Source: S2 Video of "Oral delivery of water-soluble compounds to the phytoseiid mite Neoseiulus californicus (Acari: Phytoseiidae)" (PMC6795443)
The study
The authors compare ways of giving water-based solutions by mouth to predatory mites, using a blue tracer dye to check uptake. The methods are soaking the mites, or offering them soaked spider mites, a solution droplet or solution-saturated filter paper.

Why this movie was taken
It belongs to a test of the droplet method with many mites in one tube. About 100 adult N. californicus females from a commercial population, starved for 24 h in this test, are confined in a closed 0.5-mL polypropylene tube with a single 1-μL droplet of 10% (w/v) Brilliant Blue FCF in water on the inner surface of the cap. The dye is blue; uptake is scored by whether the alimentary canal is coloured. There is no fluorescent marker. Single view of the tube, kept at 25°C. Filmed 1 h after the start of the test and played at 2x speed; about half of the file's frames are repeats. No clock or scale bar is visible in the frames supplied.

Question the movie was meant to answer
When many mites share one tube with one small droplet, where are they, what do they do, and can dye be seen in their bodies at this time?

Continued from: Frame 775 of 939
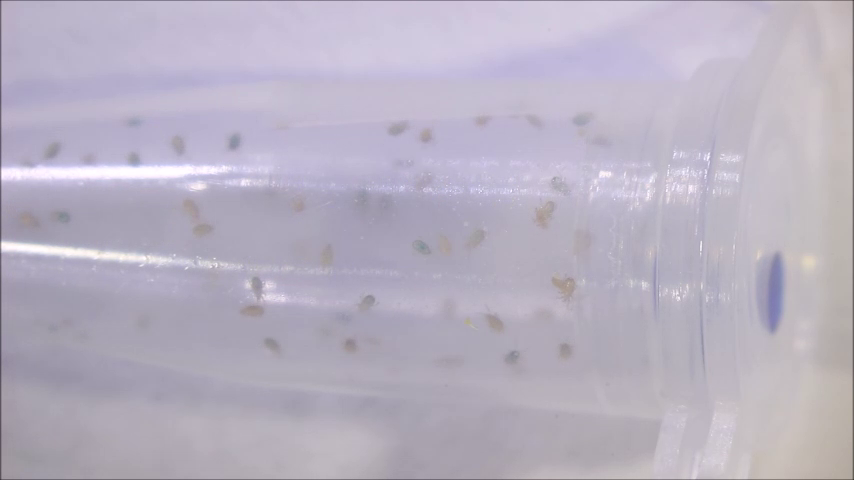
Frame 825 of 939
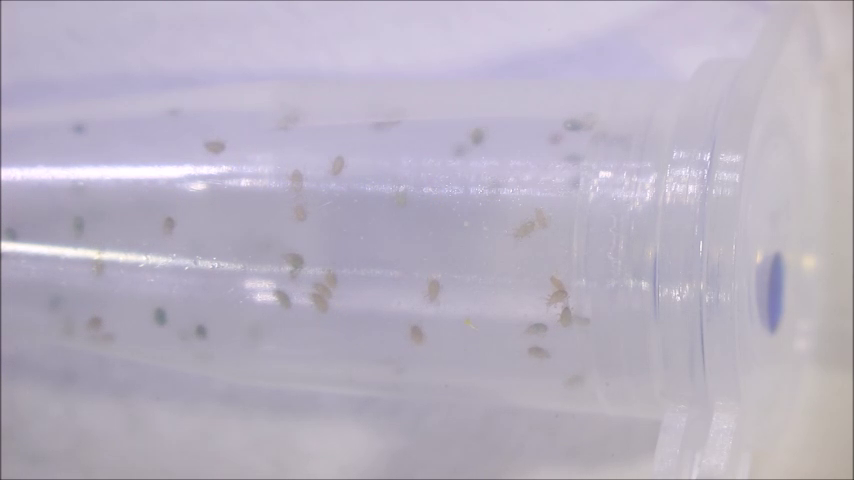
The mites build a new gathering on the open wall, again showing that pausing on contact does not need the ridge. Three tan mites arrive in an oblique line and finish pressed side by side. Next to them, a turquoise-centred mite walks down from the upper wall and comes to overlap a tan one, and the two then shift slightly together. Probing or clinging would fit, though mites on opposite walls can overlap in view. A faint tan mite nearby holds its place throughout and gains an end-to-end neighbour, so mites also rest away from the edge.

The tan-grey pair on the open wall parts early with both walking, supporting brief probing or threat over predation. At the bent mite, tan companions stay packed in a leggy chain for most of the interval, keeping feeding possible but unproven. The upper clump opens because the visitor swings off to one side; the stationary mite beneath it is uncovered in the same place and pose, which fits a dead or stuck mite better than a resting one.

Blurred shapes come and go above the droplet in about half the interval, probably mites crossing the cap beside it. Drinking is not resolved and the droplet keeps its size.

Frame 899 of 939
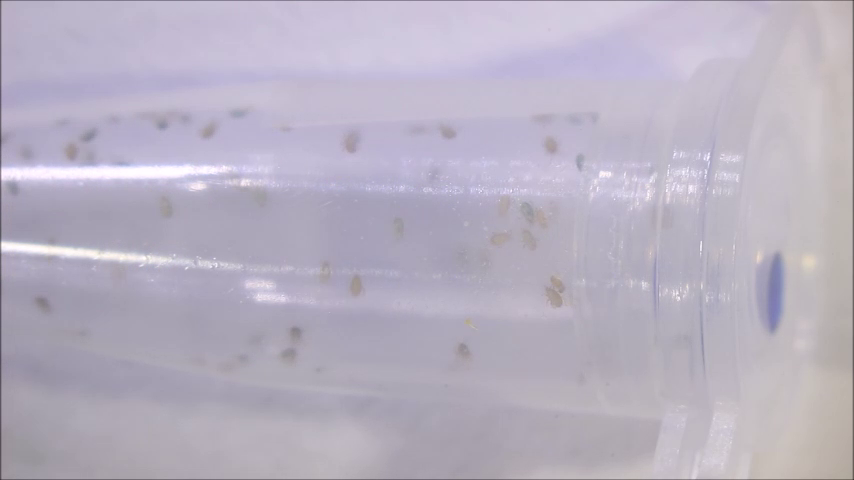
The mites dissolve the open-wall gathering almost at once, and others build new ones in turn. Farther down the tube, about three dyed mites converge beside a tan one, tan mites then mix in, and the group disperses. Walkers later collect just short of the ridge, where about five end up close together, one blue-green among tan neighbours. Both gatherings mix dyed and undyed mites, so having drunk probably does not determine who meets whom.

The converging trio gives one of the best comparisons for uptake: turquoise cores lie inside paler margins beside a tan body in the same light. This fits dye in the midgut of some mites and little or none in others.

At the bent mite, tan companions stay in a chain for most of the interval, then shrink to a compact pair. Its visitors can therefore remain for long periods, but feeding, clinging and probing are still unresolved. The stationary tan mite higher up keeps its pose. The faint tan mite that was resting on the open wall walks off, as a living rester would. Many mites finish along the upper wall far from the cap.

Blurred shapes appear above the droplet early and below it late, so visits to the water probably continue, without resolved drinking.

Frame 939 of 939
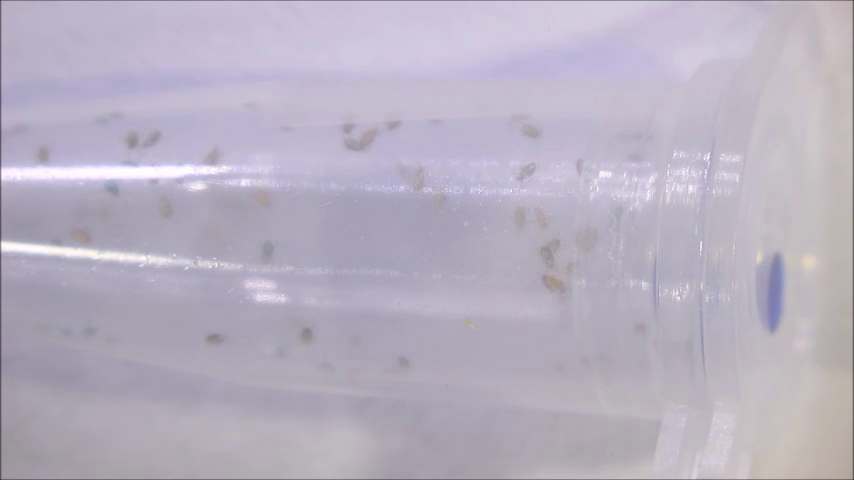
The mites end the movie as they began it, roaming and pausing on contact. Far from the cap on the upper wall, at least two vivid blue-green mites and a tan one draw into a tight clump. It holds for about half the interval, then opens into separate walkers. This grouping is mostly dyed, unlike the earlier mixed ones, but its quick break-up gives no reason to infer attraction between fed mites. A lone tan mite on the nearby wall keeps its place throughout, probably resting.

At the ridge, the five-mite gathering spreads out and tan mites line up beside the bent mite. A dyed mite finishes among them, and the bent mite still does not leave; nor does the motionless tan mite higher up. Elsewhere on the upper wall, tan mites end in a curved, touching pair.

A blurred shape below the droplet leaves about a third of the way through, and others stand above it for most of the interval, so the water is probably still being visited. Overall, dye is evident in several mobile mites but not in many tan ones. The movie supports uneven uptake, with mites still reaching the droplet; it does not resolve drinking and cannot give the fraction fed.

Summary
Starved female *N. californicus* find water by walking and touch, since phytoseiids are blind. Swallowed liquid is pumped into the midgut and its caeca, where dye can show through the translucent cuticle. Filming starts 1 h into the test; without a clock, I give times within the movie as frame numbers.

At frame 1, mites are scattered along the wall and the droplet is intact. By frame 47 nearly all visible mites have moved, and blue-green bodies stand out among tan ones, including inside the collar. From frames 71 to 287, mites gather at the step before the collar, pause in contact and leave. Clusters also form on the open wall by frame 389 and around frame 825, so meetings do not require an edge. At the cap, blurred mite-sized shapes come and go beside the droplet through most of the movie. The longest stay is just below it, from about frame 337 to 489, at first small and greenish, then a larger body. At frame 939 mites still roam, dyed and tan intermixed. The droplet shows no measurable change. Much of the visible dye was present from the start, so it was swallowed before filming; further drinking during the movie is likely but not resolved.

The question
The movie answers partly. Where they are: most visible mites are on the tube wall, about three times denser just short of the step than elsewhere, with some in the collar and usually at most one or two faint shapes at the droplet (frames 95, 275, 395–475, 717). These are seen through blurred plastic, so their distance from the water is uncertain. What they do: most walk, pause on contact and separate; two tan mites never walk. Whether dye is in their bodies: yes in several, with turquoise centres inside paler margins (frames 195, 447, 729), as in the paper's close-up movie of dyed females at a droplet. Roughly one in five of the sharper bodies in view looks blue-green, but this varies widely with who is in view and how colour is judged. Pale dyed mites may be missed, so the fraction fed is unknown. Drinking itself is not resolved.

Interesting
1. Two tan mites near the step are probably dead or disabled. One keeps the same place and pose all movie; the bent one shifts or turns mainly while others touch it. Walkers repeatedly press against both, some for long periods (frames 341–385, 741–825). I am confident of the immobility, less so of death, and unsure whether visitors probe or feed. Close-up filming and later recovery would test this.

2. The droplet seems to serve few mites at a time, with one shape holding a place beside it for about a sixth of the movie, while many mites meet at the step and one dyed mite follows the step past the cap end (frame 729). Slow discovery and long stays could both limit uptake. I am moderately confident of the visits, unsure about drinking. Film the cap face-on, and compare stepped with smooth tubes and one droplet with several.

3. Dye looks uneven: vivid and tan mites share the same light (frames 863–880). This could reflect chance discovery, different thirst, or meal size and clearance. I am confident of the difference, not its cause. Track marked mites from time zero, then measure dye in each.

